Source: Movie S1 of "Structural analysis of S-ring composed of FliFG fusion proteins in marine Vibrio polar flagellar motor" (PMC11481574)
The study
The authors make Vibrio alginolyticus FliF-FliG fusion proteins in E. coli, purify the MS-rings they form (the MS-ring is part of the flagellar motor's rotor), and study ring structure, mainly by cryo-electron microscopy.

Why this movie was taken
It accompanies the structural work by imaging purified rings in liquid with high-speed atomic force microscopy (tapping mode). The fusion protein carries the FliG-G214S mutation, which strongly biases the motor's rotational switch. Rings were deposited on bare mica and imaged in buffer at room temperature. There are no cells and no fluorescent marker; the colour scale is not defined in the text, but by AFM convention brighter means higher above the surface. Single panel, 0.15 s per frame, printed clock from 0 to 9.75 s, scale bar 30 nm. The captions of Movies S1 and S2 both say G214S, although the text also mentions a G215A sample; this file is listed as S1.

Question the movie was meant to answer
What do the centre and periphery of a purified mutant FliFG ring look like in solution, and does either change over seconds?

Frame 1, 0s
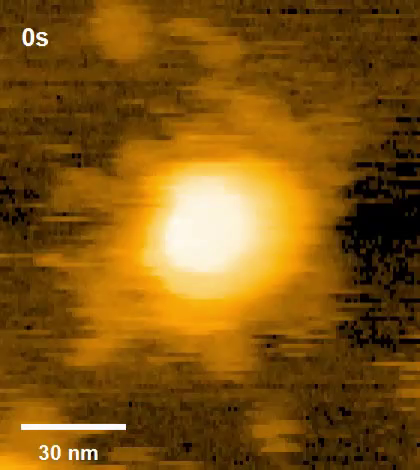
The specimen is a purified piece of the rotor from a polar flagellar motor. In the cell, many FliF subunits assemble into the MS-ring in the inner membrane, and FliG binds FliF's cytoplasmic tail to begin the C-ring. Sodium-driven stators push on FliG to turn the rotor, and rearrangements of its hinged domains set the rotation direction; in other work, G214S biases the Vibrio motor counterclockwise (PMC7505661). Here FliF and FliG are fused, with no membrane, stators or ion flow, so the movie can probe the ring's shape and intrinsic flexibility, but not rotation or switching.

At the start, one particle stands on the mica as a compact, tall body, presumably the packed FliF. Its summit is about 25 nm across, near the 24 nm of the Salmonella S-ring (PMC8092281), but that match is loose, because the body is over 40 nm wide a little lower down and the tip broadens tall objects. No pore is resolved, and none could be expected to show: the displayed height is flat over the middle 20 nm or so, as if the scale were saturated. The summit sits off-centre, so the ring may be tilted, but the offset lies along the fast scan direction and could come from the tip or its feedback. Which face points up is unknown.

Around it lies a low, ragged apron roughly 75 nm across, broken into streaks between scan lines. This is probably FliG, which was partly disordered in Salmonella FliF-FliG rings (PMC6079021), though detergent, loosely adsorbed protein or scan noise could contribute. One frame cannot establish motion.

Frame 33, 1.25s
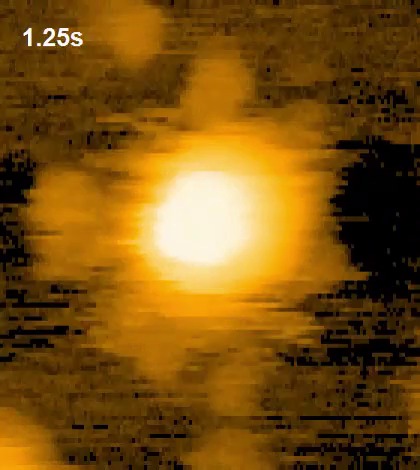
The tall core of the ring holds its shape while the low protein around it rearranges several times a second, though not everywhere equally. The core keeps its roughly 25 nm summit and off-centre profile through 1.25 s, as expected for tightly packed FliF subunits, and still shows no pore.

Around it, the apron changes outline from one scan to the next. One flank carries a short rounded lobe at 0.25 s, loses its definition, and by 1.25 s extends a lobe about 20 nm wide reaching some 50 nm from the core's centre. A broader lobe lies beside a neighbouring flank, where only streaks lay at 1 s. Because each lobe spans many consecutive scan lines, scan noise alone is now a weaker explanation. Flexibly tethered FliG domains, clustering and spreading by thermal motion, probably contribute, but a lobe this wide is more than one domain even allowing for tip broadening.

By contrast, a narrower lobe on the far flank keeps the same place beside the core in every scan from 0.25 to 1.25 s, so some outer protein is held, perhaps by sticking to the mica. Some material may not belong to the ring at all: a separate patch sat nearby at 0.5–0.75 s and was gone by 1 s, more like loose protein or detergent diffusing on mica. Nothing here indicates switching.

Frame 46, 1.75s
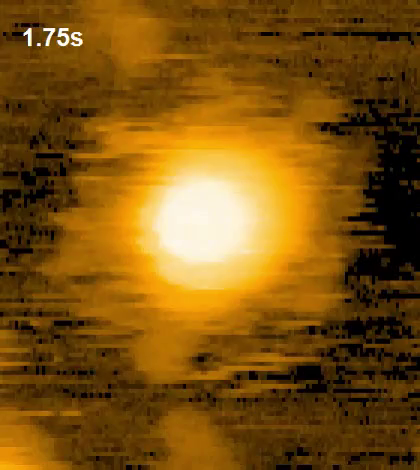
The outer protein of the ring settles into brief lobes on some flanks and stays put on another, while the FliF core again keeps its summit and shows no pore. The two lobes of 1.25 s are still present at 1.5 s but smaller, one about 10 nm shorter. By 1.75 s they have broken up into ragged streaks on their flanks. The narrower lobe on the far flank, in place since 0.25 s, is still there about 44 nm from the core's centre, so it has now outlasted them by more than a second.

The short-lived lobes shrink where they are rather than drifting off, which favours material tethered to the ring, such as FliG domains on flexible linkers. A freely tethered domain would explore this distance far faster than one scan, so a lobe lasting a quarter of a second probably means several domains clustered or stuck briefly to mica, and streaks mean motion between scan lines. The long-lived lobe is then probably a cluster held more firmly by the mica, or an adsorbed particle lying against the ring. Tip pushing could drive some of the motion, and separate patches nearby also change, so loose protein or detergent remains possible.

The deep lows beside the core are probably line-levelling artefacts, so the apron's edge there is unreliable.

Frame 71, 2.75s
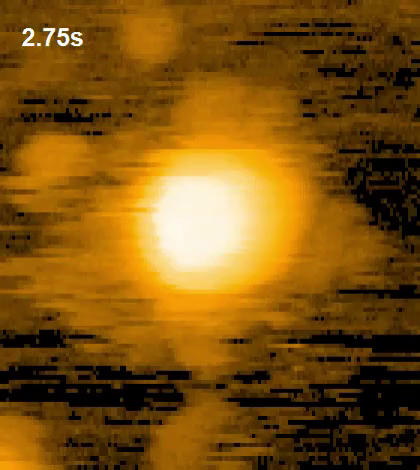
Part of the ring's outer protein now appears to extend away from the rigid core, and it may even detach. At 2–2.25 s the apron surrounds the core fairly evenly. By 2.5 s it has gathered into a lobe against one flank. At 2.75 s a rounded patch about 17 nm wide lies some 10 nm further out, with only faint streaks between it and the ring.

If this is the same material, it could be clustered FliG at full stretch on flexible FliF linkers, with the linkers too thin or mobile to resolve. It could equally be loose protein or detergent leaving the ring. Similar patches persist on the mica well away from the core, so material that looks unattached is certainly present. This weakens my earlier inference of tethering; a return toward the same flank would restore some support.

Another flank forms a broader projection, while the FliF core keeps its off-centre summit and still shows no pore.

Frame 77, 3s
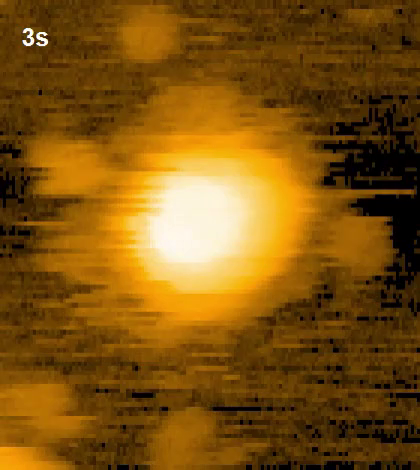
The ring's outer protein keeps redistributing around a core that holds its shape. The separated patch now lies roughly 5 nm closer to the flank it may have left, with streaks filling more of the gap. This partial return is what a tethered cluster of FliG domains would do, and it restores a little support for that reading, but a loose particle wandering on mica could take the same step.

On the opposite flank, the broad projection has condensed into a rounded patch about 15 nm wide, joined to the core only by a faint, low zone. The two patches sit at different distances, one a little over 40 nm and the other about 47 nm from the core's centre, so they do not point to one fixed linker length. A third lobe has shifted sideways along the ring, and a small projection has gone. One patch farther out has barely moved, as expected for material stuck to mica.

The FliF core still shows no pore.

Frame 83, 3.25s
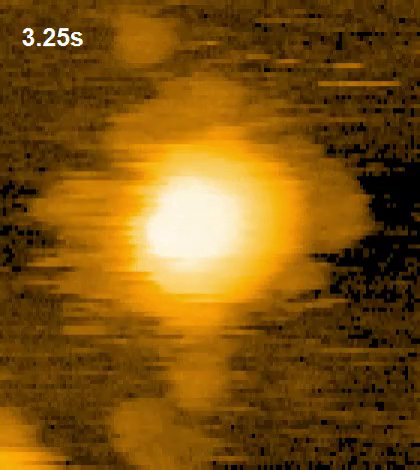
The ring's outer protein now rejoins the core on both flanks where it had separated, as clusters of FliG domains on flexible linkers would if they stretched out and relaxed back. The rounded patch has become a broad lobe continuous with the ring, its outer edge about 5 nm closer in, although levelling artefacts make that edge uncertain. The opposite patch has spread into streaks that fill its gap, suggesting faster motion between scan lines. Return at both sites strengthens the tethering reading, but loose protein that touched the ring again would look the same.

A third flank has extended a projection with a head about 15 nm wide on a fainter neck, the head lying roughly 47 nm from the core's centre. A neighbouring patch on the mica shifted sideways at the same time, so the head may be loose material arriving rather than FliG at full stretch. The FliF core keeps its summit and shows no pore.

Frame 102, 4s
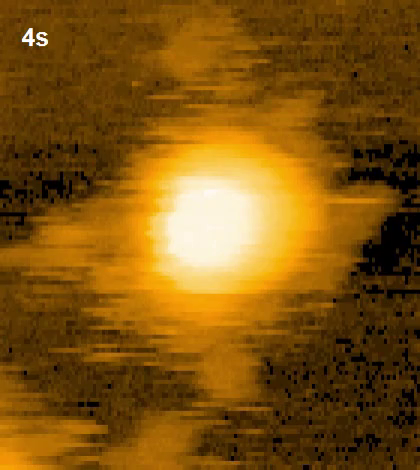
The outer protein of the ring goes through repeated excursions from the same flanks, which is better explained by flexibly attached FliG than by chance visits from loose particles. The flank that had rejoined the core separates again at 3.5 s, reconnects by 3.75 s and extends a pointed projection at 4 s, although levelling blurs its outer edge. The narrow-necked projection shrinks to a streaked stub at 3.5 s, as a patch appears nearby on the mica, broadens to a short wedge at 3.75 s and carries a rounded head again at 4 s. A third flank spreads into a broad lobe, narrows to a head, then fades into streaks.

The heads lie between about 40 and 47 nm from the core's centre. That range could reflect how far FliG can stretch, but the core's broadened skirt hides anything closer than about 30 nm, so lobes can only be recognised beyond it. Exchange with loose protein or detergent remains possible.

The core shifts about 5 nm at 4 s and the narrow-necked projection shifts with it. Patches on the mica move by differing amounts, so scanner drift is likely but not proved. The compact FliF body persists and still shows no pore.

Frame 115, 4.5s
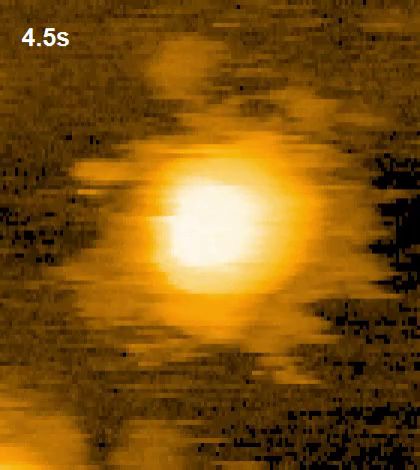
The ring's outer protein keeps exploring positions around the rim while the FliF core holds its off-centre summit, still without a pore. One flank's projection first appears as a broad lobe, then as a streaked finger by 4.25 s, then as a shorter one about 15 nm further along the rim at 4.5 s. Its former site becomes low, and its main mass stays about 35–45 nm from the core's centre. A tethered FliG cluster swinging sideways could do this, as could neighbouring subunits extending in turn. The finger's abrupt edges between scan lines suggest it moved during the scan.

The headed projection persists through 4.25 s, making it one of the longer-lived contacts, probably stuck to mica. By 4.5 s it is gone, with only streaks displaced sideways. If those streaks are the same material, the two projections moved in opposite senses around the core, so this is not ring rotation. A separate patch on the mica remains nearby, so loose protein or detergent still cannot be excluded.

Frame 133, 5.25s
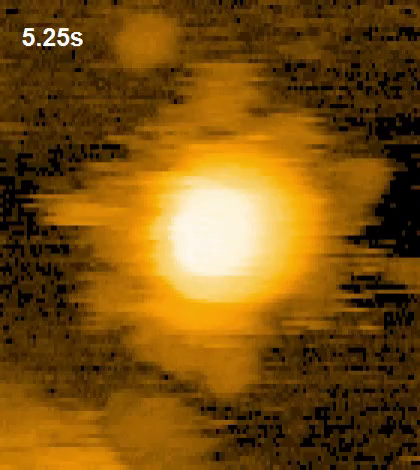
The ring's outer protein now reaches farther than before, in several directions at once, while the FliF core stays compact and still shows no pore. On one flank, a broad column stands out by 4.75 s with its tip nearly 60 nm from the core's centre. It narrows by 5 s, touching a neighbouring rounded patch, then shortens to about 50 nm by 5.25 s, while the patch stays rounded and ends a few nanometres farther out. The column may therefore be extended FliG clusters, perhaps with loose protein added, and no single linker reach describes all the lobes.

On the opposite flank, the headed projection lost at 4.5 s is back at 4.75 s in almost its old place and stays there to 5.25 s. Reappearance at the same site, within a few nanometres, favours an attached FliG cluster that the mica holds between excursions, although a sticky spot on the mica could also recapture loose protein. A third lobe shifts about 15 nm along the rim meanwhile, though levelling blurs its outer edge. Because its neighbours stay put, this is local swinging or subunits extending in turn, not ring rotation.

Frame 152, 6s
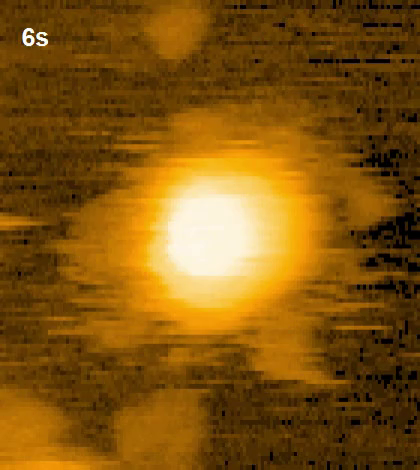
The ring's outer protein pulls in on one flank, comes away on another and stays put on a third, so the apron probably mixes tethered and loose components. The long column shortens to a small head about 40 nm from the core's centre by 5.5 s, shrinks to a faint bump by 5.75 s, and by 6 s is only a smooth rim, as extended FliG relaxing back would look.

On a flank at right angles to it, a finger that had formed at 5.25 s moves outward: streaked and partly separate by 5.5 s, a rounded head just over 50 nm out by 5.75 s, and at most a streak beyond 60 nm by 6 s. That looks more like a loose particle leaving, though the last streak may be different material.

The projection opposite the column, probably held by the mica, keeps its place through 5.75 s, a full second after it returned. By 6 s it stands about 20 nm along the rim at a similar radius, as a tapered, slanting lobe. It either let go and swung, or a neighbouring subunit extended as it retracted. The FliF core is unchanged, with no pore resolved.

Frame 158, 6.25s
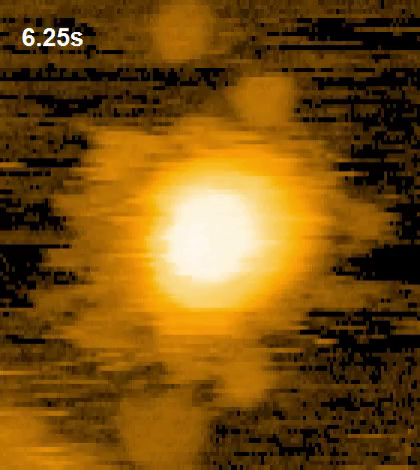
The outer protein of the ring spreads out again on several flanks at once, while the FliF core keeps its off-centre summit and still shows no pore. A broad lobe emerges about 35–40 nm from the core's centre where there was only a low slope at 6 s. The darker mica exaggerates this spread, because line levelling has changed the background.

The best-defined lobe at 6 s is replaced by a rounded head about 14 nm along the rim, with its radius still near 40–45 nm. A tethered FliG cluster swinging sideways would keep its radius this way, as would one subunit retracting while a neighbour extends. The core does not turn visibly with it.

A compact patch about 18 nm wide also appears, beside another flank and at a similar distance. It has no clear neck and resembles a patch farther out that stays put on the mica, so it may be loose protein or detergent that has just settled rather than extended FliG.

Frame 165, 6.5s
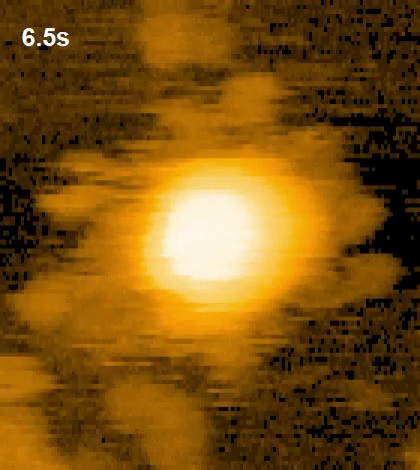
The ring's outer protein separates into discrete lobes on several flanks, as flexible FliG clusters would if they extended independently, while the FliF core keeps its summit and shows no pore. The broad lobe on one flank has drawn apart into two streaked fingers, the longer reaching about 50 nm from the core's centre, with a rounded lobe further along the rim reaching almost 60 nm. On the opposite flank, a second lobe now stands beside the existing one, also reaching beyond 55 nm. These lengths again argue against a fixed 40 nm reach, and loose protein joining the apron could account for the longest ones.

The rounded head seen at 6.25 s has faded to a low, streaked stub, consistent with FliG relaxing back or moving too fast to trace. The compact patch I suspected of being loose persists, shifted about 4 nm, with streaky material now beside it and toward the ring, so whether it is attached remains open.

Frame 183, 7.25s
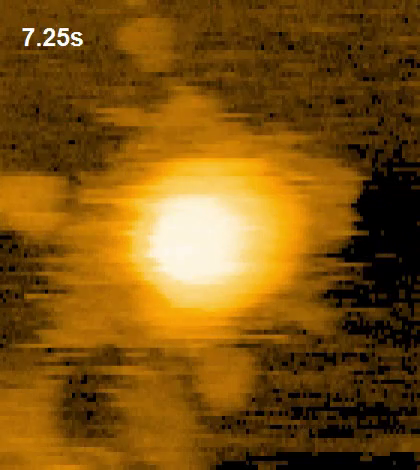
The outer protein of the ring draws in on some flanks while material on another condenses and moves away, so the apron still looks like a mix of tethered and loose components. The two fingers merge into one broad lobe by 6.75 s, round up by 7 s into a patch about 20 nm wide and 42 nm from the core's centre, then sit nearly 50 nm out by 7.25 s with a narrow low zone behind. Extended FliG clusters sticking together could do this, but the outward step equally suits loose protein leaving.

The compact patch I suspected of being loose instead blends into a tapered projection continuous with the apron by 7.25 s. That favours attachment, although a loose particle could have docked. On the opposite flank, a separate rounded patch at 6.75 s moves inward by 7 s and stays about 40 nm out, while the pair of long lobes retracts.

The FliF core shifts about 5 nm, probably drift, and still shows no pore.

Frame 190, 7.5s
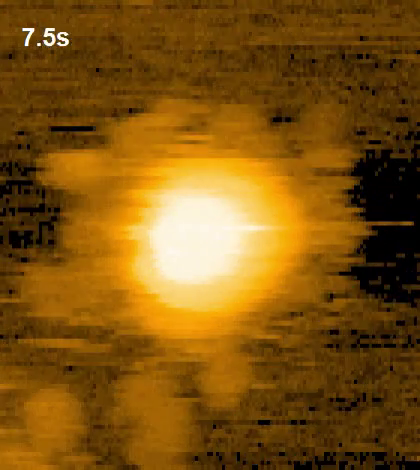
The outer protein on one flank comes back into contact with the ring, so the patch that seemed to be leaving at 7.25 s had probably not been lost. Its former site, about 50 nm from the core's centre, is now low. A lobe continuous with the apron stands some 15 nm away along the rim, its middle nearer 45 nm out. A tethered FliG cluster swinging sideways as it relaxes could do this, but one scan separates the two positions, so a loose particle could have left while another subunit extended. Further along that flank, a broad lobe now reaches about 55 nm, again beyond a fixed 40 nm reach.

Elsewhere, the tapered projection shortens and spreads into two low lobes, while a separate patch beyond it vanishes, as loose protein or detergent would. The rounded patch on another flank stays about 40 nm out, probably held by the mica.

The FliF core keeps its shape and shows no pore; the thin streak across it spans too few scan lines to be structural.

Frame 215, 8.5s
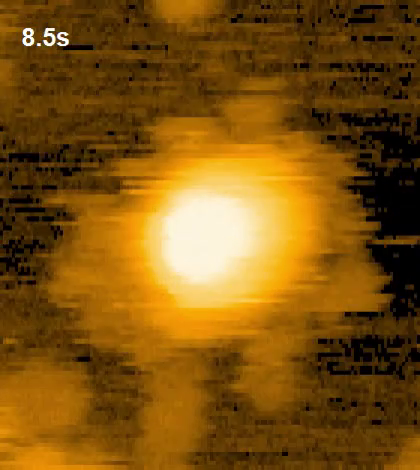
The outer protein keeps settling, blurring and settling again on the same flanks, as sticky, flexibly attached FliG would, while the FliF core keeps its compact summit and still shows no pore. The lobe that had rejoined the ring breaks into streaks by 7.75 s, then gathers slightly closer to the core by 8 s and broadens at 8.25 s. By 8.5 s only short streaks remain there, so its FliG has either folded back or begun moving too fast to trace. A finger on a neighbouring flank reaches nearly 50 nm from the core's centre at 7.75 s, blurs at 8.25 s and is replaced by a rounded patch at 8.5 s.

The patch held about 40 nm out stays in place through 8.25 s, then swings some 8 nm along the rim by 8.5 s with its radius almost unchanged, once a shift of about 5 nm shared by the core is allowed for. Any hold by the mica was temporary, and the constant radius suits a tether. Beside it, previously separate material joins the apron as a column reaching beyond 55 nm. That probably includes loose protein or detergent docking, since this exceeds most earlier lobes.

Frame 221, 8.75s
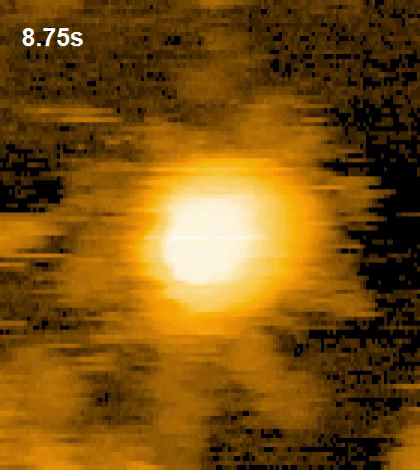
The patch that let go of its position about 40 nm out probably stayed attached to the ring. By 8.75 s it has moved roughly 6–8 nm outward, to a little over 50 nm from the core's centre, and a tapered band now joins it to the rim. A FliG cluster pulled out on its linkers would look like this, though a loose particle touching a newly extended neighbour would too. The column beside it loses definition, as if its protein had become more mobile or partly dispersed.

On another flank, a streaked patch appears about 55 nm out with a low gap toward the ring. Its abrupt edge along one scan line means it arrived or stuck during the scan, more like loose protein or detergent than extended FliG. The small rounded patch that had replaced the finger gives way to a broader, fainter lobe at a similar radius, so that protein has probably spread or sped up.

The FliF core keeps its place and summit, with no pore resolved.

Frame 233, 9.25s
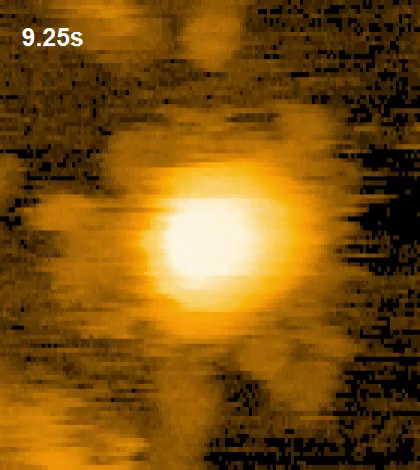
The outer protein on the flank with the tapered band stays joined to the ring, which supports flexible FliG attachment there. The patch that had moved outward draws back to about 48 nm from the core's centre by 9 s, then broadens in place by 9.25 s with a rounded mass between it and the rim. Docked loose protein could hold this position too. The neighbouring column stays extended beyond 55 nm.

On another flank, the apron pulls in by 9 s while the patch I suspected of being loose stays separate. By 9.25 s a lobe continuous with the ring is centred about 46 nm out, with its tip beyond 50 nm, and the patch has left its place. FliG may have extended afresh, or the patch may have docked, so its origin is now less certain.

A finger on a further flank shortens slightly and shifts about 10 nm along the rim. The FliF core does not follow these movements and shows no pore.

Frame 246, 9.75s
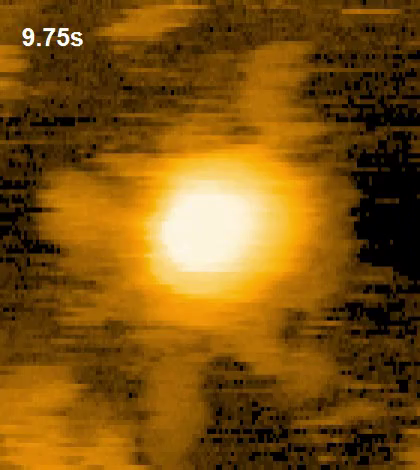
The outer protein ends the movie still moving around a compact FliF core, and the flank with the tapered band repeats its cycle of separating and reconnecting. By 9.5 s its patch has rounded up about 16 nm wide and 46 nm from the core's centre, behind a narrow low zone; at 9.75 s a band joins it to the rim again, slightly further out. Return to the same flank favours FliG on flexible linkers, although a loose particle redocking is possible.

On another flank, the finger blurs into streaks, then settles as a broad lobe reaching nearly 50 nm. Elsewhere, a short lobe is replaced by a column reaching about 57 nm as a nearby separate patch leaves its place, so loose protein may have docked.

Across nearly 10 s, the core's outline varies by about 1 nm or less from scan to scan, while the apron's edge varies by about 5 nm and most of its pattern is forgotten within about half a second. That fits a firm FliF ring with mobile FliG. The saturated summit and tip broadening would hide small changes in the core, however, and without a wild-type comparison the movie cannot attribute the mobility to G214S.

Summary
In the cell, FliF subunits form the MS-ring in the inner membrane, and FliG on their cytoplasmic tails receives the push of the stators. Here a purified ring of fused FliF and FliG-G214S sits on mica with no membrane, stators or ion flow, so only its passive, thermal behaviour (plus any pushing by the tip) can be seen. From 0 to 9.75 s the core, presumably packed FliF, keeps an outline steady to about 1 nm, apart from whole-core shifts of 4–5 nm that are probably drift. The low protein around it is mobile: its edge varies by about 5 nm, and most of its pattern is lost within two or three scans, each 0.25 s on the printed clock. Lobes separate and reconnect (2.75–4 s), a long column extends and shortens (4.75–6 s), and a broad lobe splits into fingers and re-merges (6.5–7 s). Other lobes are held: one keeps its place from 0.25 to about 2 s, and a neighbouring flank carries one for most of 3.25–5.75 s, losing and regaining it at 4.5–4.75 s, and again from 7 to 8.25 s, before it swings along the rim and then outward (8.5–8.75 s). Flexibly linked FliG that sticks to mica for varying times probably explains much of this, mixed with loose protein or detergent.

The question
The movie answers this partly. The centre appears as a tall, smooth, off-centre mound that lasts throughout (0, 3, 6, 7.5 and 9.75 s). No pore is resolved, but the displayed height is flat over the middle 20 nm or so, as if saturated, so a pore could be hidden. The periphery is low, irregular and clearly changing over seconds, as rounded lobes, streaks and separate patches replace one another (2.75–4, 6.25–7.5 and 8.5–9.75 s). The ring therefore behaves as a stable core with a mobile surround. In other work, Salmonella FliF-FliG rings had a variable cytoplasmic part, attributed to ordered and disordered FliG (PMC6079021), which suits this picture. The movie does not prove that the surround is FliG, show which face is up, or reveal an effect of the mutation, because no wild-type ring is shown; Movie S2 has the same mutation according to its caption.

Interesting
First, the lobes are often 15–20 nm wide, larger than one FliG domain even allowing for the tip, and some last 1–2 s while the rest of the apron changes. Neighbouring FliGs may cluster outside a complete C-ring and stick to mica. I am moderately unsure; truncating FliG, mutating its subunit-contact surfaces, or changing the surface should shrink or free the lobes.

Second, some lobes reach 55–60 nm from the core's centre, well beyond the 23–25 nm radius of the C-ring in Vibrio motors (PMC7505661). Unsupported FliG may splay out on its linkers, or loose protein may dock. My confidence is low; shortening the FliF linker, crosslinking, and imaging detergent-only mica would separate these.

Third, the summit stays displaced by about 2 nm toward the same side for nearly 10 s while lobes move in various directions. The ring may be held in one tilted orientation, but the offset lies along the fast scan direction, and the particle in Movie S2 shows the same offset, so an asymmetric tip or feedback lag is at least as likely. Similar patches surround both particles, so they may be the same ring. I am fairly sure of the persistence and unsure of its cause; rotating the scan direction, changing tips and measuring many rings would test it.

